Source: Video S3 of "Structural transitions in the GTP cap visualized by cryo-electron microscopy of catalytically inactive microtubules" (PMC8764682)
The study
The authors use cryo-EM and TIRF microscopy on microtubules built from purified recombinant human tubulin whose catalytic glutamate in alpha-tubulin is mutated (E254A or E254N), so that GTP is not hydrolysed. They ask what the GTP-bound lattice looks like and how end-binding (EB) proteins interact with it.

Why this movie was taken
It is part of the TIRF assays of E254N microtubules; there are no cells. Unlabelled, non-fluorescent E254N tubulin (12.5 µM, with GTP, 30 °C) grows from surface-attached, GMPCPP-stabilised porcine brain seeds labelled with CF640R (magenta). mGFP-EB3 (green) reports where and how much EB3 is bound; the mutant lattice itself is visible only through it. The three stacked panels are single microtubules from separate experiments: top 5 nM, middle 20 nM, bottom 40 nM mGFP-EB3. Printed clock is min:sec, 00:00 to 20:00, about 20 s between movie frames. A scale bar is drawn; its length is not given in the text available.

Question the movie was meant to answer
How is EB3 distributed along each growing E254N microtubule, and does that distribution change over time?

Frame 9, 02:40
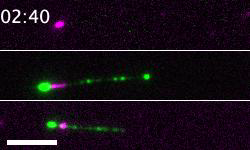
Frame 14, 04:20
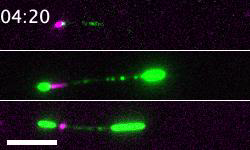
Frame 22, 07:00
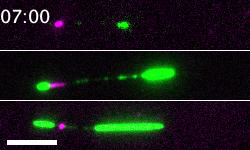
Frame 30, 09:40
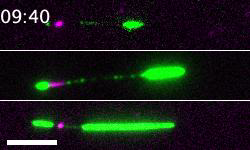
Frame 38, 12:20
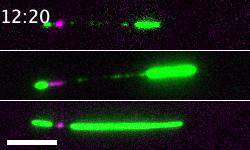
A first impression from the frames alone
Slow, fairly steady travelling boundary converts existing GTP lattice to high EB3 binding. Lattice that was visibly built and sparsely decorated becomes densely decorated by a moving edge rather than by scattered new foci merging, while the seed stays put. Conversion continues at a fairly constant pace although tip growth slows strongly after about 05:00. With no hydrolysis available to drive it, this resembles a front between two lattice states. Neighbour coupling through compaction or twist, stabilised by EB3, is a reasonable inference. Sideways growth of a second lattice sheet or microtubule backward along the shaft would look the same.

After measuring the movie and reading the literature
EB3-rich zone spreads back along existing microtubule
On one microtubule that cannot burn its fuel (GTP), a sharp edge of dense EB3 binding started at the growing tip and crept back over already-built lattice until it reached the seed, a behaviour the source paper already shows, counts and explains as a cooperative change of lattice state.

The mechanism cannot be tested from these movies: tubulin is dark, EB3 is clipped at display maximum, and no structure spans a boundary. What can be tested is whether the edge moves, and it does.

In the 40 nM panel a GTP-locked E254N microtubule first grows a sparsely decorated arm. At frame 10 its tip turns EB3-bright. The tip continues outward while a sharp inner edge runs back over lattice already built, reaching the seed at frame 45 and staying there. The edge is about 3 px wide, with no bright foci building up ahead of it. It averages 4.7 px/min relative to the seed, 0.47 µm/min or about 8 nm/s. Speed varies twofold, from 3.2 to 6.4 px/min, while the tip slows almost fivefold. The seed drifts 4-5 px, too little to matter. The dim stretch fades, but so does the 20 nM one, so fading says nothing about the front.

The front appears in 2 of 3 microtubules at 40 nM in the movies: this one, and a short arm in S2 whose inner edge shifts under 1 µm and also stops at the seed. These were picked by the authors. At 20 nM in S1, 0 of about 12 arms show it clearly. In this movie the 20 nM boundary is almost fixed and the 5 nM boundary moves tipward.

Conversion of existing lattice explains this best: start at a boundary, arrest at the differently built seed, reversed direction at low EB3. Compaction and twist are inferred from end-state structures. A second polymer growing backward is not excluded, since front speed resembles growth. It must stop at the seed in both fronts and leaves the 5 nM retreat unexplained. One measurement sits awkwardly: the glow beside the bright zone drops about twofold where the tip slowed. S2 shows no such clear step, and overlap, tip lifting or lattice change could each cause it.

The main finding is not new. The source text calls the minus-end-directed boundary a 'slow and remarkably cooperative lattice transformation'. Fig. 2D shows this microtubule, Fig. 2F counts the class, and the Video S3 legend names it. The Fig. 2D stills for 15:00 and 20:00 seem exchanged relative to the movie, a small slip. Later work cites E254N segments as lattice cooperativity. The finding is correct, already reported and already interpreted, so it scores low.

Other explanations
1. A second microtubule or sheet growing back along the shaft (about 12%), untested. For: front speed 8 nm/s is close to growth at about 10 nm/s; tubulin is invisible; a roughly twofold halo step where the tip slowed would fit two filaments becoming one. Against: it must stop at the seed edge in both fronts; the other arm nearly stalls (3.2 to 0.4 px/min after frame 20) while the front keeps 3-6 px/min, weak because the front need not be a minus end; it does not explain the 5 nM boundary moving tipward, since these microtubules show no catastrophes.
2. Scattered foci merging: not supported at this resolution.
3. Saturation, blooming or drift: not the cause. The 20 nM panel has a larger halo, yet its edge hardly moves; drift is 4-5 px.
4. EB3 self-association spreading without lattice change (about 5%): untested. Nearly fixed 20 nM boundaries and arrest at the seed fit lattice state better.
5. For the halo step only: bent tip lifting out of the evanescent field, a protofilament-number change, or a third EB3 density.

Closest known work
Nearest: PMC8764682 (source, opened): same event, movie and explanation. Left as new: only a front speed from one microtubule, a short S2 repeat and an unexplained brightness step.
PMC11893814 (opened, passages): E254Q/E254N mosaic microtubules; cites E254N segments as especially evident lattice cooperativity; no moving front in the passages read.
PMC12186500 (opened, passages): review of structural switching; cites EB compaction of E254N, tau envelopes and kinesin-induced expansion; asks how cooperative lattice changes are.
PMC13128492 (opened, passages): tau envelopes, cooperative bounded layers on microtubules; different protein and lattice.
PMC7018511 (abstract seen in search only): EBs bind blocked-hydrolysis microtubules with high affinity.

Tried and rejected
First S1 kymograph lines missed most microtubules (wrong tile offset), redone in a check. One script failed on missing values, rerun in a check. Bright-core intensity is clipped, so the halo was used; that fails in the middle panel, where the glow saturates. Red signal over the bright zone is a compression edge pattern, not tubulin. 'Constant speed' rejected as stated. My earlier reading of dim-stretch fading as linked to the front is withdrawn: the 20 nM panel fades too. The halo step did not repeat in S2.

